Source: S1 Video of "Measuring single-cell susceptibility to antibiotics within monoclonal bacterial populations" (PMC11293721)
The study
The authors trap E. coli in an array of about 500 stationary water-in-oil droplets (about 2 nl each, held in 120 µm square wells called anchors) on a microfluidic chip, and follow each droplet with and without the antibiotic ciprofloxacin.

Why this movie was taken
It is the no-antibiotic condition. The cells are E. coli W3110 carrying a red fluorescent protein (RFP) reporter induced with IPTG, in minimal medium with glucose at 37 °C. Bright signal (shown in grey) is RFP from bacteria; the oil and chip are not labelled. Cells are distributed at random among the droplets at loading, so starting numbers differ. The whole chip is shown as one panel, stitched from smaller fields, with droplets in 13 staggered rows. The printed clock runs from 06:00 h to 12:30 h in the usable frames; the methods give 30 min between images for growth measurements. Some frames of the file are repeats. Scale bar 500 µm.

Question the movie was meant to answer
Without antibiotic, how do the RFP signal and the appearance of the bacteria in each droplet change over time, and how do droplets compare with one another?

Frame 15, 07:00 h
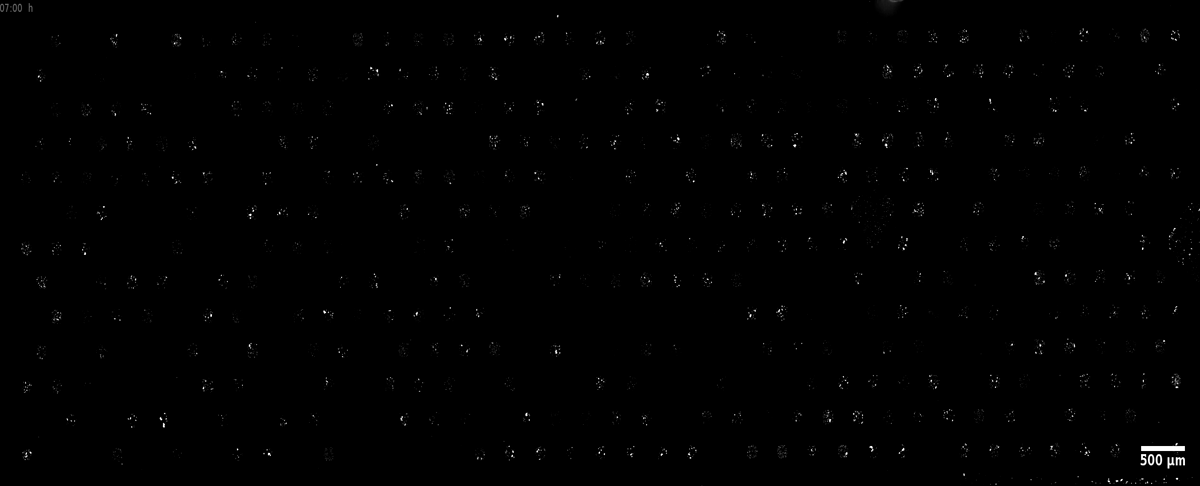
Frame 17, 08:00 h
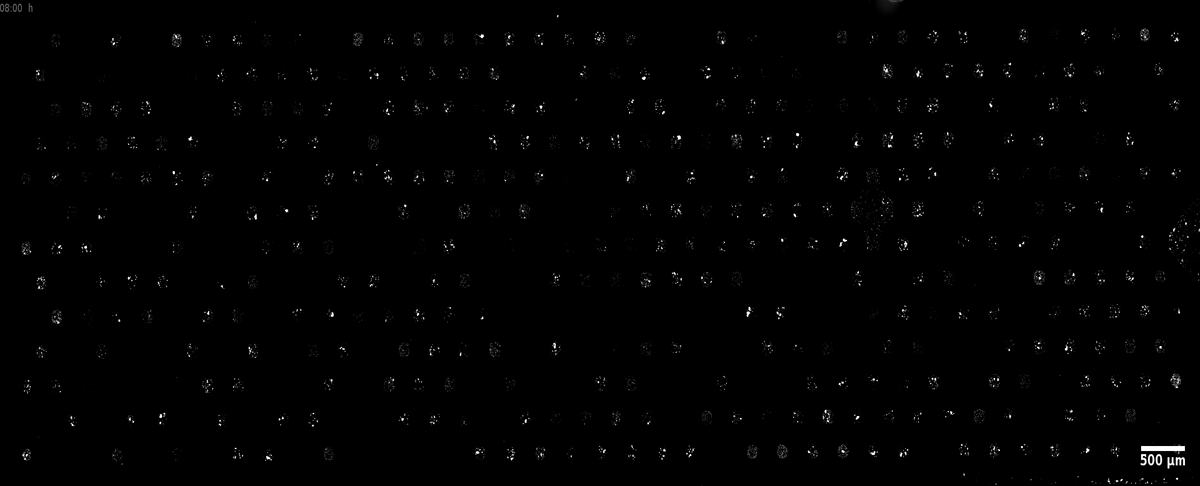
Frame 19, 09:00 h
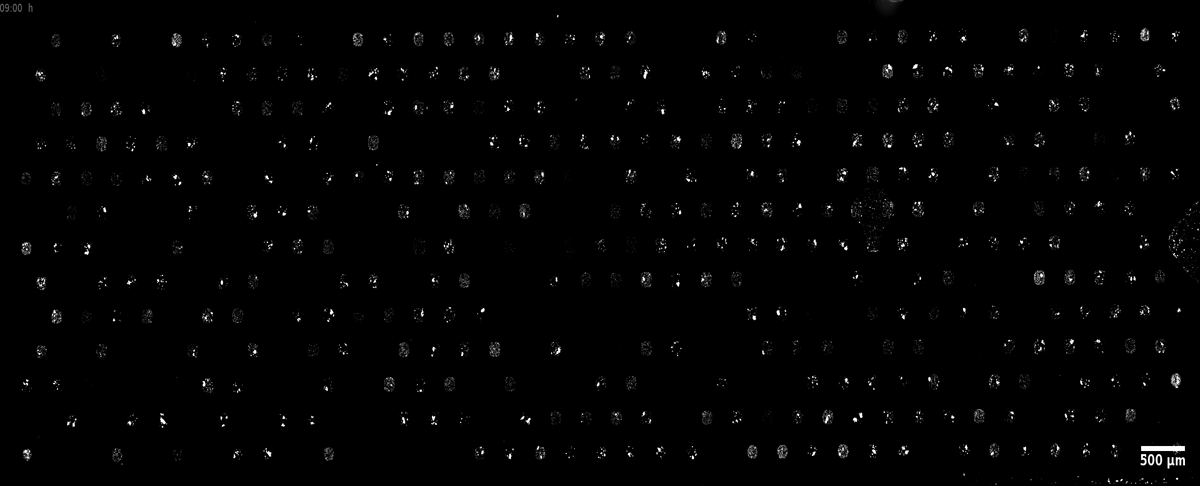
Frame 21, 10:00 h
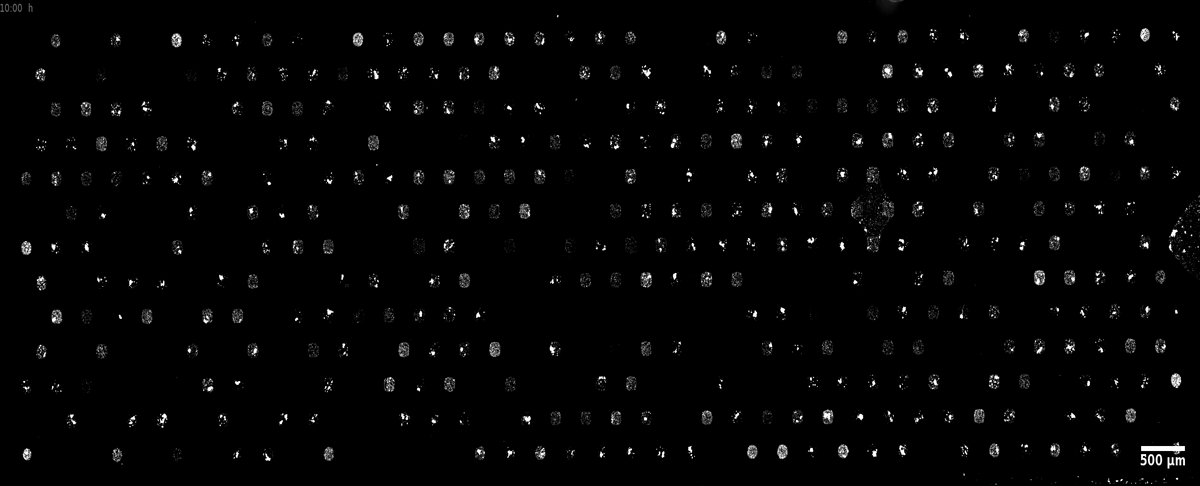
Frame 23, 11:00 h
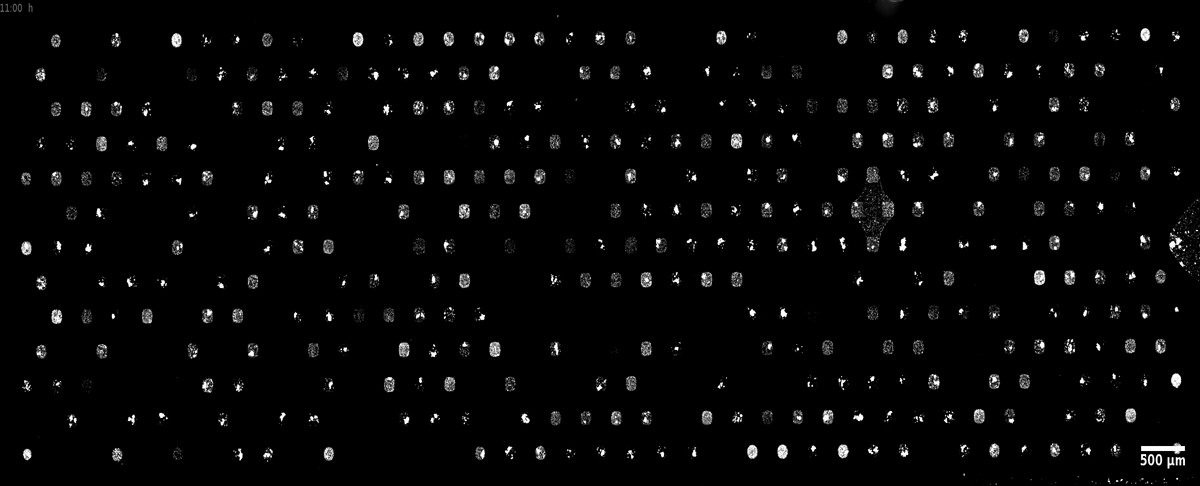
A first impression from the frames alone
Late-appearing populations are mostly dispersed, while early ones often clump. Frames: in the close-up, droplets that are nearly dark at 06:00-07:30 h emerge as fine, even grain and mostly stay that way to 12:30 h. Many that are bright at 06:00-07:00 h already hold a few coarse points and later form masses. The link is not absolute: one early, bright close-up droplet fills with fine points and saturates evenly. Inference: founders may sometimes have been loaded as small sticky clusters, giving a droplet both a head start and a clumping phenotype. Founder number would then not be simple Poisson. Alternatives are a density threshold that late droplets have not reached, or low RFP hiding small clumps. If the clusters exist at loading, a droplet survival assay would be counting clusters rather than single cells.

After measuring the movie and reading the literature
Bacteria clump or fill droplets; latest mostly fill
In one antibiotic-free movie, bacteria in 133 of 334 occupied droplets gathered into lumps while 201 droplets filled; the last 58 to light up were mostly the filled kind (46 of 58), but early droplets were not mainly clumping ones, and whether clumps were loaded as clusters could not be tested directly.

The test that would settle the reader's idea, single-cell images of these droplets at loading joined to their later texture, cannot be run on this movie. What follows is one chip without replicate.

By 12:30 h, 133 of 334 occupied droplets hold their signal in compact masses with the rest nearly dark, and 201 are filled. Lit area is clearly bimodal.

The link between timing and texture is half right. Of 58 droplets crossing a fixed RFP level after 7.5 h, 46 are filled. Before 7.5 h, 121 of 276 are compact, with no rise towards the earliest; by fifths the share is uneven, 28% to 54% in the first four. At the lowest threshold both states cross at 4.6 h; at higher ones compact droplets lead by up to 0.4 h. The reader's proposed test, texture at matched RFP, gives rho near 0.4 but is coupled: a simulation without clumping gives 0.77 from brightness variation alone or 0.33 from founder number. At high RFP the sign flips, where the display clips.

Loaded clusters are not supported, nor strictly excluded. Compact droplets show fewer early spots, but brighter ones in 12 of 15 matched comparisons, and a tight cluster would count as one bright spot. Against clusters, compact droplets have no clear early lead in total signal over all filled ones, and the single clumped droplet in Fig 5a is separate cells at 4 h before clumping by 8 h. The paper's t=0 counts are roughly Poisson, with a small excess at 3-4. A density threshold fits poorly: 80 fine droplets reach over twice the displayed signal of clumped ones.

Late dispersed droplets have spots near the display floor. A simulated floor delays them 0.5-1 h, less than the observed 1.8 h, so dimmer or slower-starting cells may contribute. This cause is inferred.

The paper reports clumping in some droplets and suggests adhesins. Later stationary-droplet work finds planktonic and clumped droplets without drug and no obvious relation to bacterial number; another study saw control clumps, more at low inoculum. What is left is the count of the split and its weak, late-only timing link. A founder-inherited adhesive state such as Ag43 is possible, but the simple mixture model was rejected. Both other movies contain ciprofloxacin and cannot replicate the control.

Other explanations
1. Founders loaded as sticky clusters (first reader), about 12%. For: early spots brighter at matched count (12 of 15 comparisons); a tight cluster counts as one spot, so spot counts and Fig 2i cannot exclude it; Fig 2i bars lie somewhat below Poisson at i=1 and above it at i=3-4 (by eye). Against: no head start over all filled droplets at low thresholds; the 1 clumped droplet in Fig 5a is separate cells at 4 h.

2. Density threshold not reached by late droplets, about 8%. Against: 80 fine droplets end at mean RFP 21,577 v 8,898 in 133 compact (compact clipped); 65 of 196 filled droplets reach RFP 8000 with even texture; some late ones look dispersed at 24 h in Fig 1e (by eye, not counted). RFP is not cell number, so this is not final.

3. Low RFP hides small clumps, about 10% as the whole account. For: late droplets are near the floor. Against: most late ones fill evenly by 12:30 h (46 of 58).

4. Founder-inherited adhesion state (Ag43 or fimbriae), about 25%, a possible mechanism within the best explanation. For: all-or-none split; filled-with-clumps class crosses earliest (5.74 h), partly circular. Against: the Poisson mixture expects 144/94/95 compact/fine/mixed, observed 133/80/121, p=0.0015; rejected at all five cuts (p 0.013 to 2e-6).

5. Position or stitching, about 5%. Neighbour agreement 0.527 v null 0.519, p=0.35; compact fraction 0.46/0.37/0.38 by thirds, but 0.21-0.58 by row, and the bottom row is both earliest (5.21 h) and most compact. The neighbour test had no positive control.

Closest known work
Nearest: PMC11293721 (source, opened): same clumping and images, no timing or founder link. 
PMC13744871 (opened, passages): stationary droplets labelled planktonic/clumped; no-antibiotic cells give either or both, and there is no obvious relation between morphology and bacterial number in a droplet; no emergence-time test in passages read. 
PMC7039976 (opened): E. coli DH5alpha in about 2 nl droplets, clumps in some control droplets, more at low inoculum and near-inhibitory cefotaxime; endpoint only. 
PMC3764049 (opened, passages): Ag43 ON/OFF phase variation in E. coli K-12, inherited by colonies; 5 of 100 colonies aggregated; bulk cultures. 
PMC10269875 (title and abstract only): adhesin-mediated aggregates. 
Left as new: counts of the two-state split (133 v 201 of 334) and its weak, late-only relation to emergence time in this one movie.

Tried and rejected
Matched-total-RFP texture as the main test: coupled to per-cell brightness and reversed by clipping. Fine/mixed split: descriptive only, since it selects dim droplets. Poisson founder mixture: rejected. Neighbour effect: none found, without positive control, and rows vary. Repeated frames: frames 1-12 are dim, not identical. Reading founders from S1 at t=0: signal too low.

